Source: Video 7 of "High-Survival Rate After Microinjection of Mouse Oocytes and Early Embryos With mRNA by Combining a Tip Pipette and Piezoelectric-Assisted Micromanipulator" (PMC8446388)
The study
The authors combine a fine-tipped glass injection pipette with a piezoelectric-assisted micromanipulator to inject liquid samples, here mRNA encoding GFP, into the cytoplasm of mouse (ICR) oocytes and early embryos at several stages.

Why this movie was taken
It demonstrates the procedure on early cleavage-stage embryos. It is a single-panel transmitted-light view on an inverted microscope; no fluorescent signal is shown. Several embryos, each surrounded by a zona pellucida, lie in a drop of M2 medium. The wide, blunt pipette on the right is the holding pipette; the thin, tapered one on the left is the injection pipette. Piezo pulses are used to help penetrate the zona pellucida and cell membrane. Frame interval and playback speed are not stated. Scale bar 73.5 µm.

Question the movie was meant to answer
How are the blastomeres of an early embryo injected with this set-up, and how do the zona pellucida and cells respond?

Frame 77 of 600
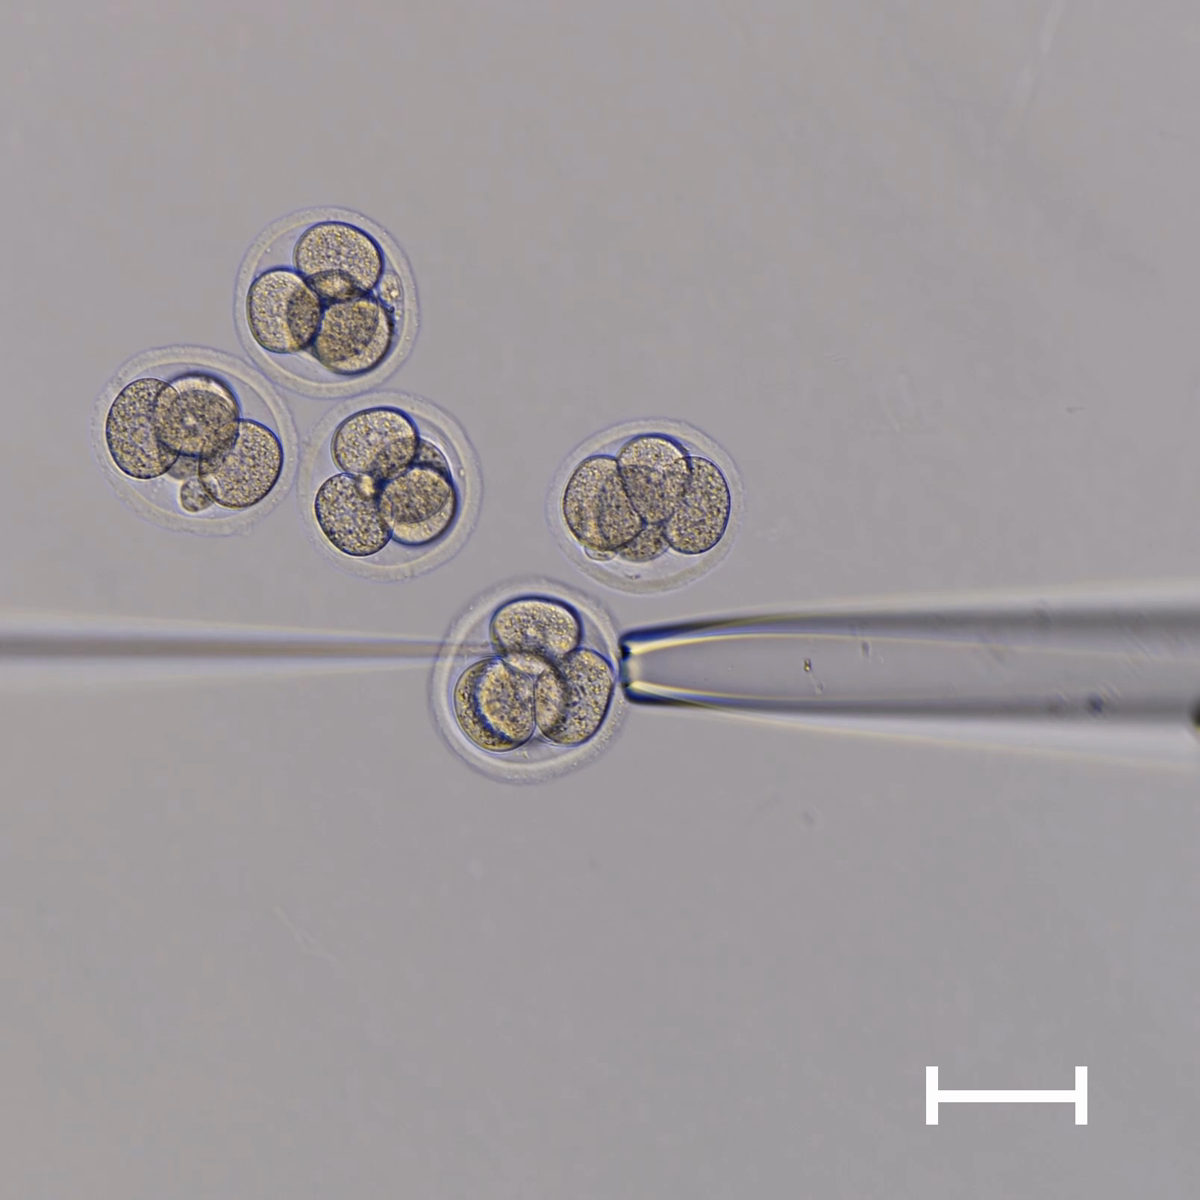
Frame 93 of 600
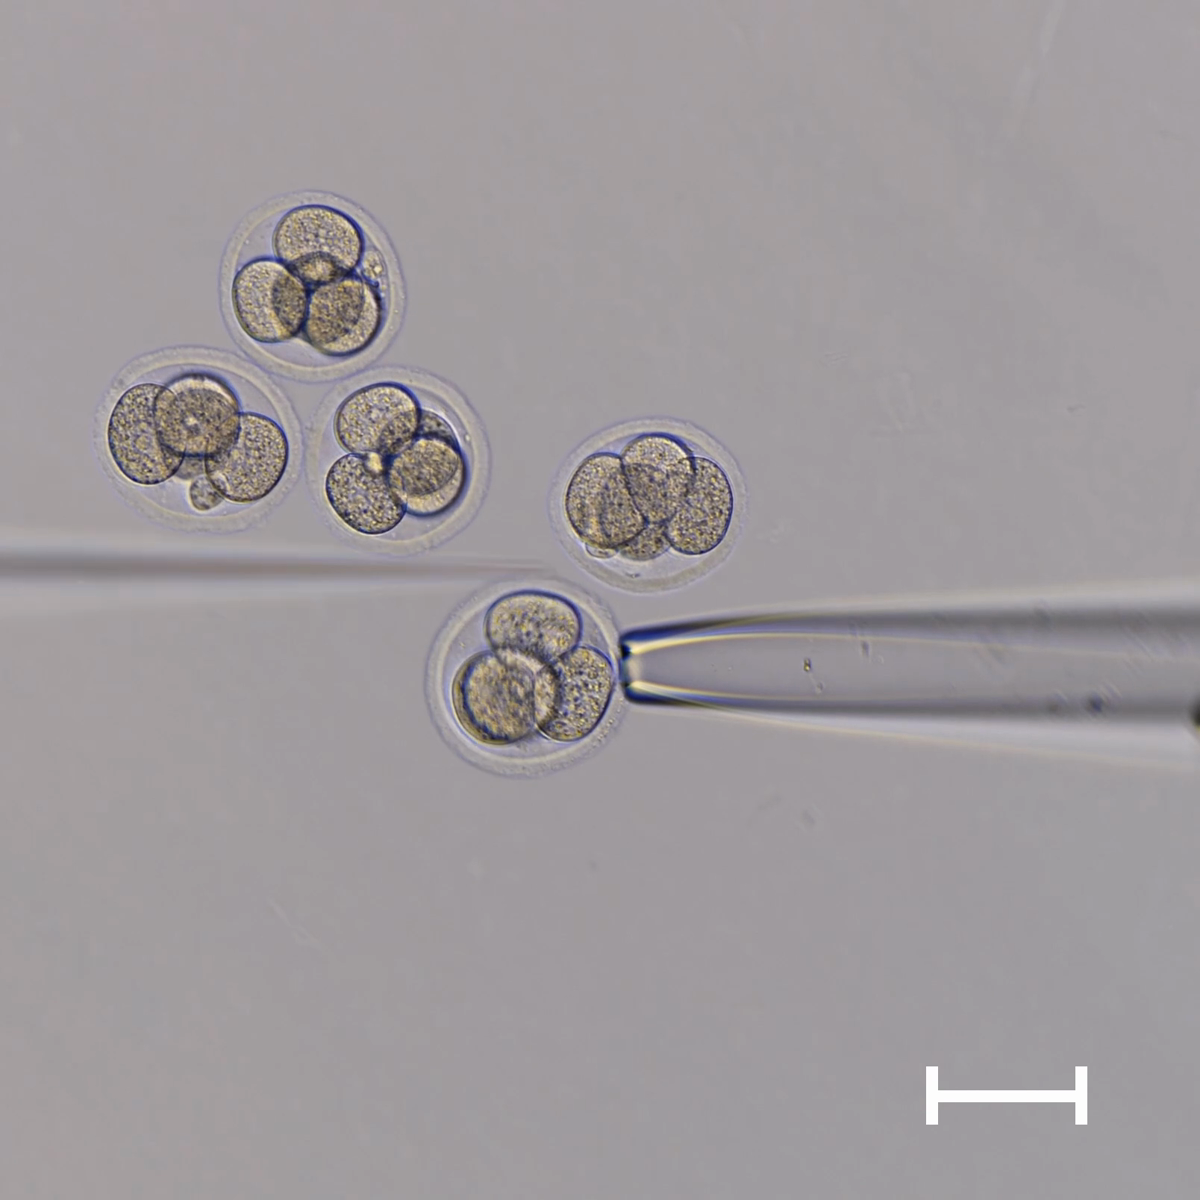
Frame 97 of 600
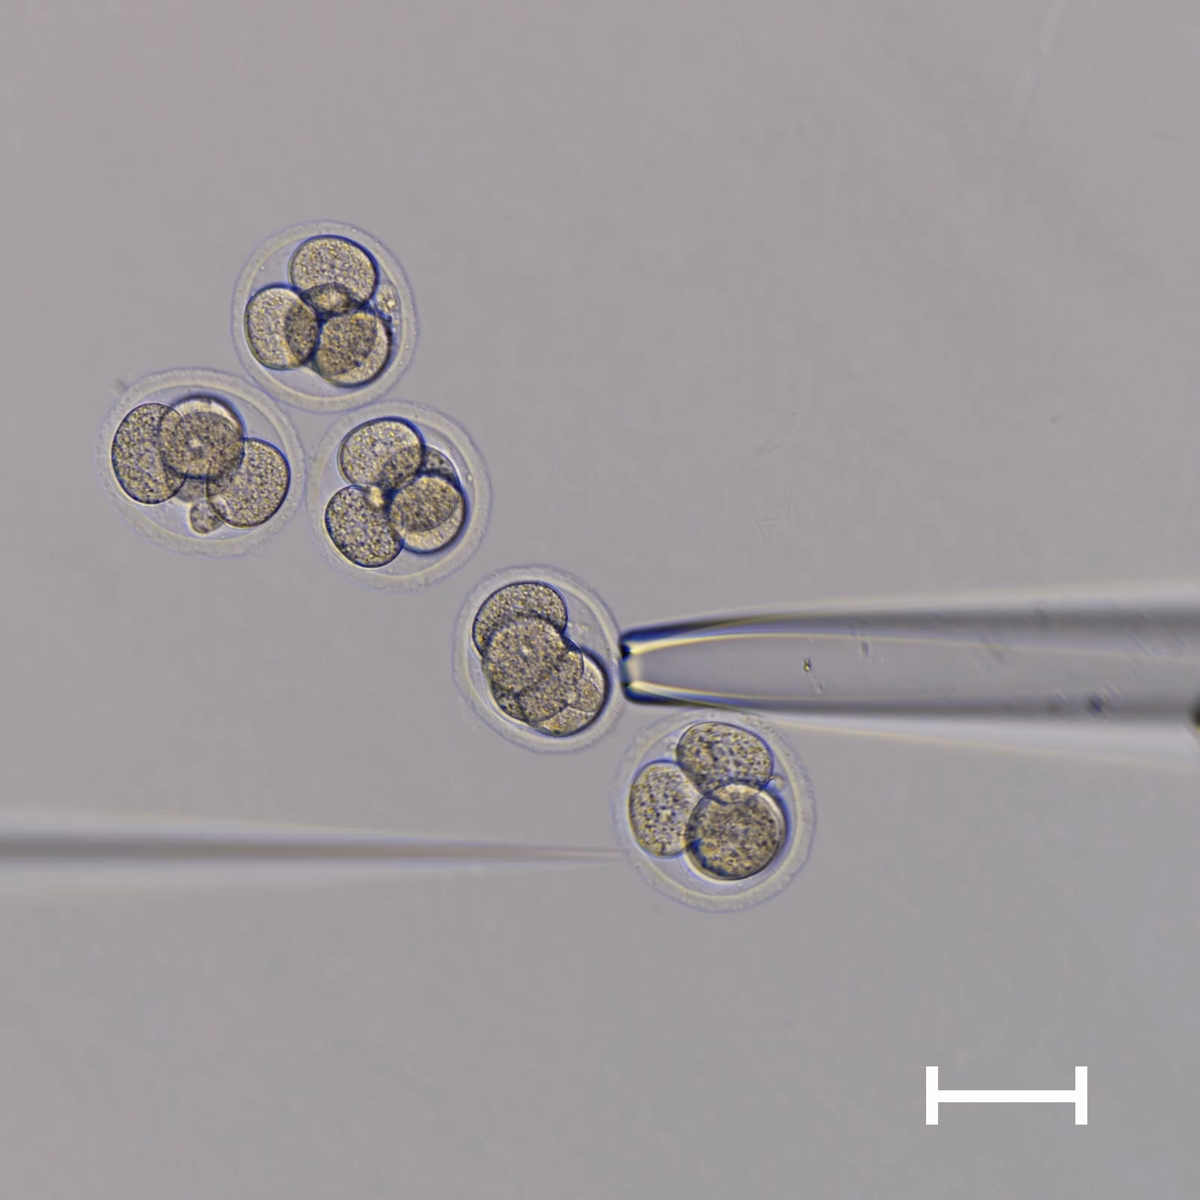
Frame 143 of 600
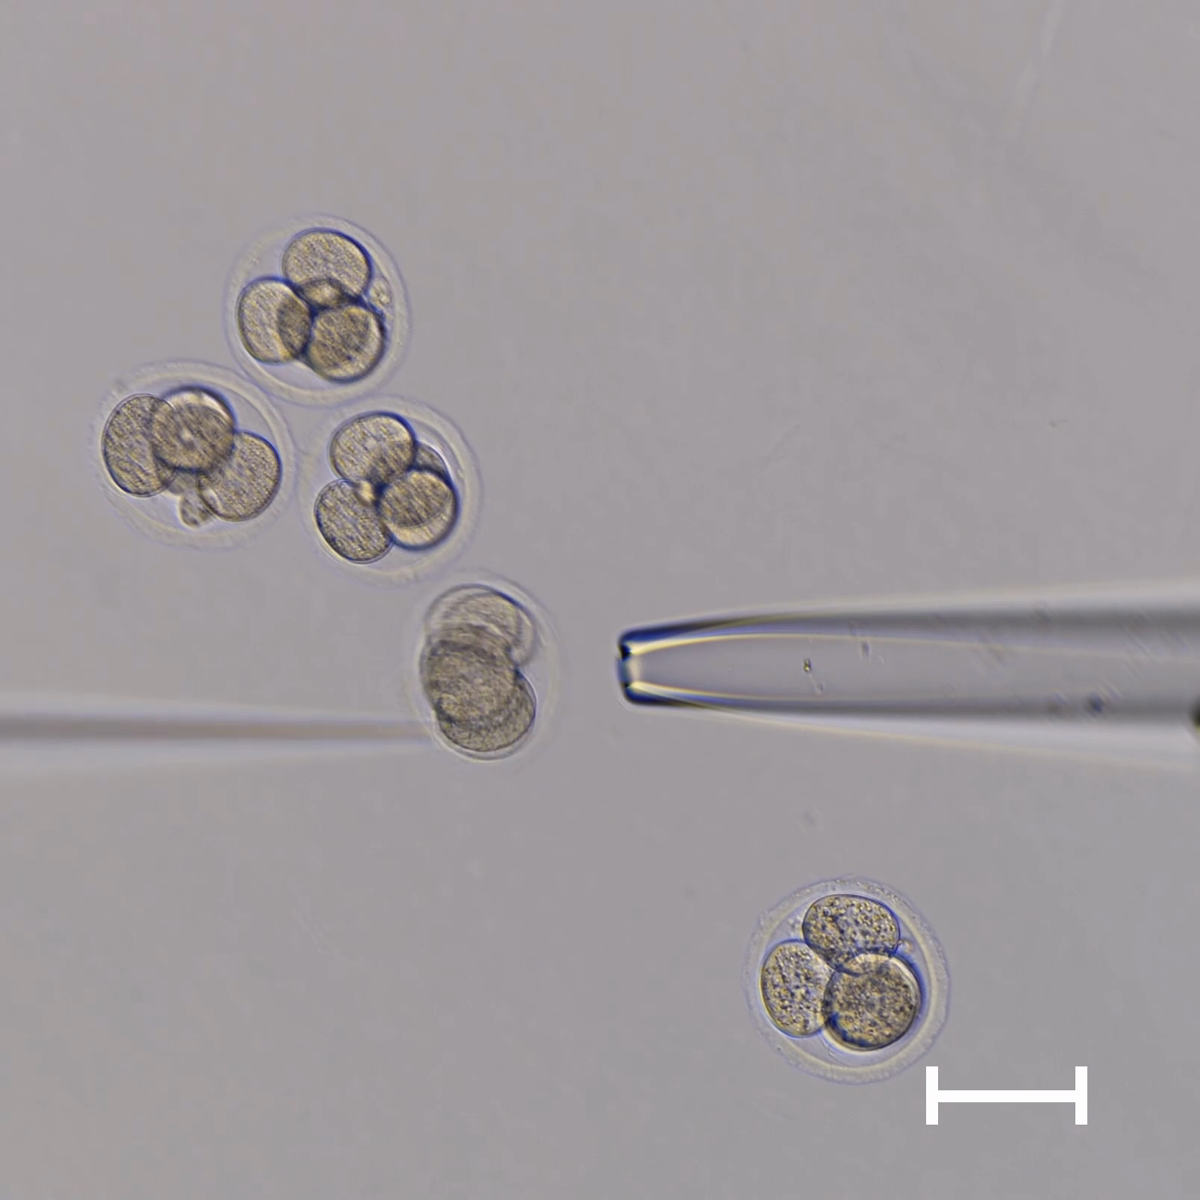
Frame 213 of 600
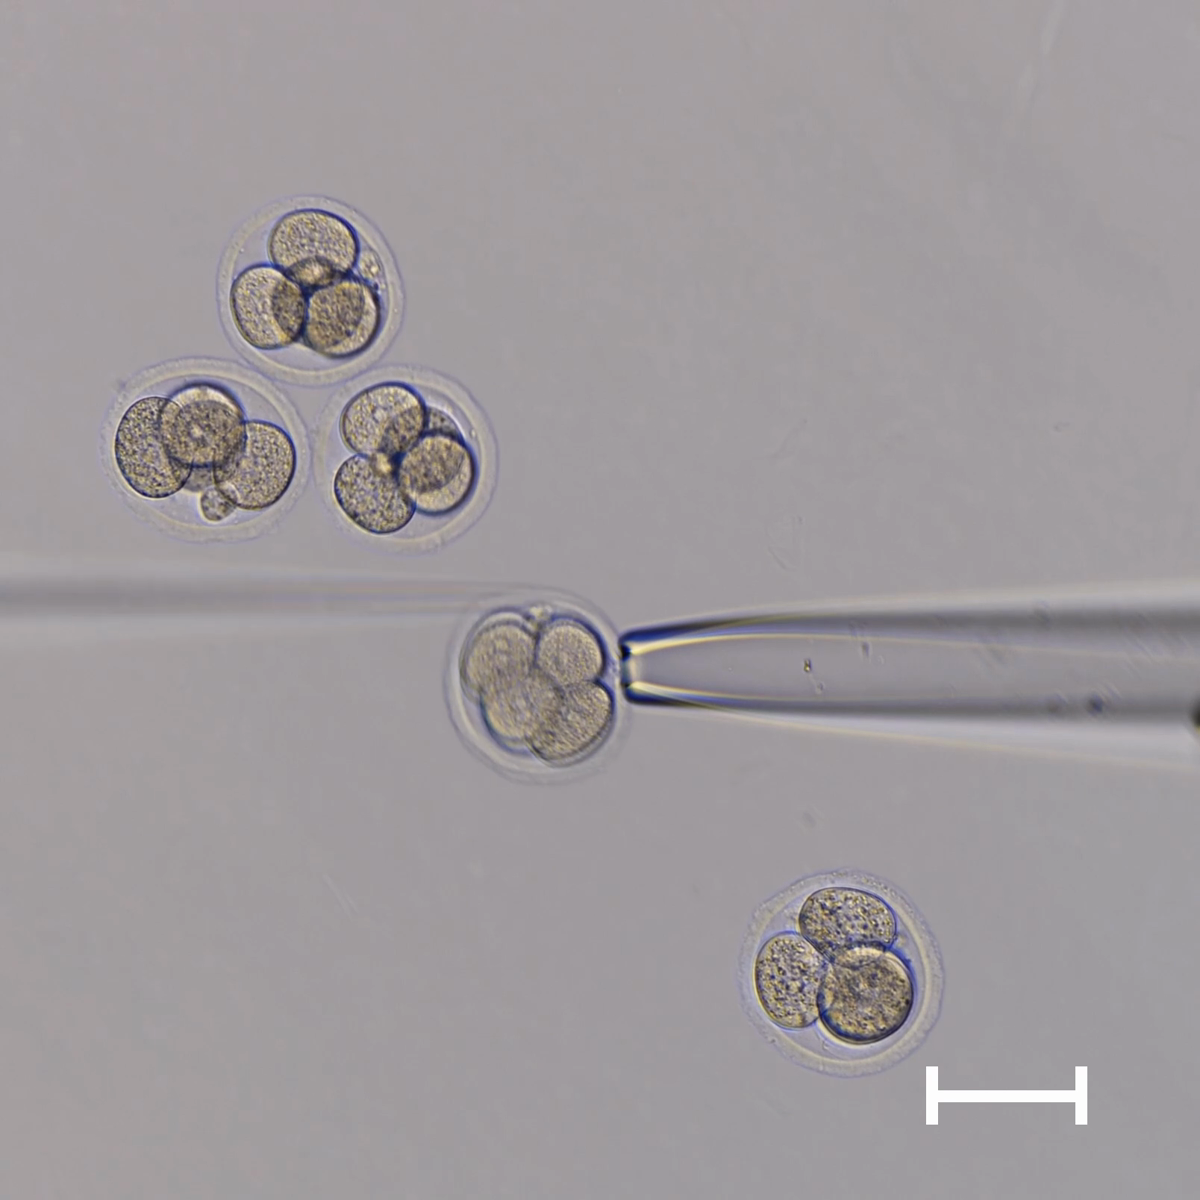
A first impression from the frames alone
Every indented blastomere recoils suddenly just before the tip is withdrawn, with a similar short lag. Seen: in all five dwells the cell stays indented for many frames, then springs partly back while the shaft is in place (about frames 78, 201, 303, 416, 529). Withdrawal follows within roughly 3-10 frames (86-88, 204-205, 308, 420, 533-534). Inference: the recoil is probably tied to the operator's action, such as a piezo pulse and expulsion, and not to random failure of a slowly creeping membrane. A small preparatory pull-back would give the same lag, so the timing alone does not prove rupture. The recoil is a label-free candidate marker of membrane entry.

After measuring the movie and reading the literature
Injected embryo cells spring back just before needle withdrawal
In five of five filmed mouse embryos the dented cell springs back by one to three micrometres while the injection needle is still and three to eight frames before it is pulled out, most likely because the membrane has just given way and sample is entering, although the film cannot prove this.

Three tests that would prove membrane entry cannot be run: there is no piezo trigger log, no failed injection and no GFP record for the filmed cells. What follows is a description of movement, with a cause inferred.

A blastomere pushed by a fine needle stays dented while its membrane holds. When the load drops, the cell returns along the needle. In five of five embryos the largest such step before withdrawal falls at frames 78, 201, 304, 417 and 529, and the touched edge comes back by 2.8-6.3 pixels, about 1.3-3 µm. Withdrawal follows after 8, 3, 4, 3 and 4 frames, so 'similar lag' fits four of five. Embryo 1 creeps before its step, so 'sudden' is weaker there.

A small pull-back was the main worry. Registration of the tapered shaft finds 0.1 pixel or less of axial movement at the recoil frame in five of five. Small sideways or later axial movement in embryos 3, 4 and 5 may add to their later edge travel.

Granules inside the target are rearranged at the same moment, while an untouched cell is not. Extended to the whole dwell, this is the lowest value in four of five; in embryo 1 an earlier frame with needle movement is equally low.

The repeat is uneven. Video_8 is the same file. Video_5, at the 1-cell stage, shows clear recoil in four of five dwells and a weak one in the fifth. Video_6, with 2-cell embryos, shows it in two of five; two merge with withdrawal and one is absent or ambiguous. Granule change is clear and separate there in only one of five. Recoil is thus common but not demonstrated in every injection.

The source paper describes the likely cause: needle inserted, injector expelling, smallest piezo pulse at the same time, quick withdrawal once injection is seen to be complete (Figure 4). Figure 5 shows GFP mostly in single blastomeres of 4-cell embryos, so the method delivers, but in embryos not linked to this film. Recoil itself is not described.

Dents that end in oolemma breakage are already graded in human ICSI (PMC7653966), and piezo pulses are stated to break the membrane (PMC12401136). What is left is a small measurement in blastomeres. The observation stands; membrane entry is the best reading at about 80%; its use as a marker is untested, and Video_6 speaks against a simple one.

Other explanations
1) Expelled fluid pushes or swells the cell or the dent without, or well after, membrane entry: about 10%. For: near edge moves more than far edge (4/4), smudge in Video_5. Against: granules rearrange inside the target (4/5 as dwell minimum); GFP in Figure 5, not linked to these cells.
2) Spontaneous delayed membrane failure, the operator reacting: about 6%. For: creep in embryo 1; a reacting operator gives the same lag. Against: recoil within 3-8 frames of withdrawal in 5/5 and the described protocol. Not excluded without a trigger log.
3) Preparatory pull-back of the needle: about 3%. For: same lag; small sideways or late axial shaft movement in embryos 3, 4 and 5. Against: axial shift 0.1 px or less at the recoil frame in 5/5.
4) Codec, focus or stage artefact: about 1%. Untouched cells 0.99-1.00 at all five recoil frames.

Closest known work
Nearest: PMC7653966 (opened in passages): in human ICSI the needle forms a funnel until the oolemma breaks, with normal, sudden or high-resistance breakage and persistent funnels, citing earlier classifications. Same: indentation followed by breakage as a visible operator cue. Differs: oocytes, conventional ICSI, no edge tracking, no lag to withdrawal.
PMC12401136 (opened in passages): states that in piezo-ICSI the membrane is broken by piezo pulses; bovine oocytes, no recoil described in the passages seen.
PMC8446388 (source): same procedure, recoil not described.
PMC9659053, PMC11548678, PMC8875814, PMC3140481 (opened in passages): rupture prediction, penetration deformation and strain, robotic zygote injection; no recoil-to-withdrawal lag in the passages seen. PMC12912583 opened by keyword, no match. PMC1550249 seen as abstract opening only.
Left as new: only the frame-by-frame measurement in five blastomeres with the shaft shown still, and the within-cell granule change.

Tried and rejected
Preparatory pull-back at the recoil frame (shaft registration checked with artificial shifts). Codec or focus artefact. Video_8 as a replicate (identical). Pure translation of the whole embryo (far edge and neighbours move less). Raw shaft-width profiles too coarse. Granule change as a perfect marker: rejected, 4 of 5 here and clear and separate in only 1 of 5 in Video_6. Not testable: trigger, pressure, failed injections, GFP per filmed cell, lag in seconds.

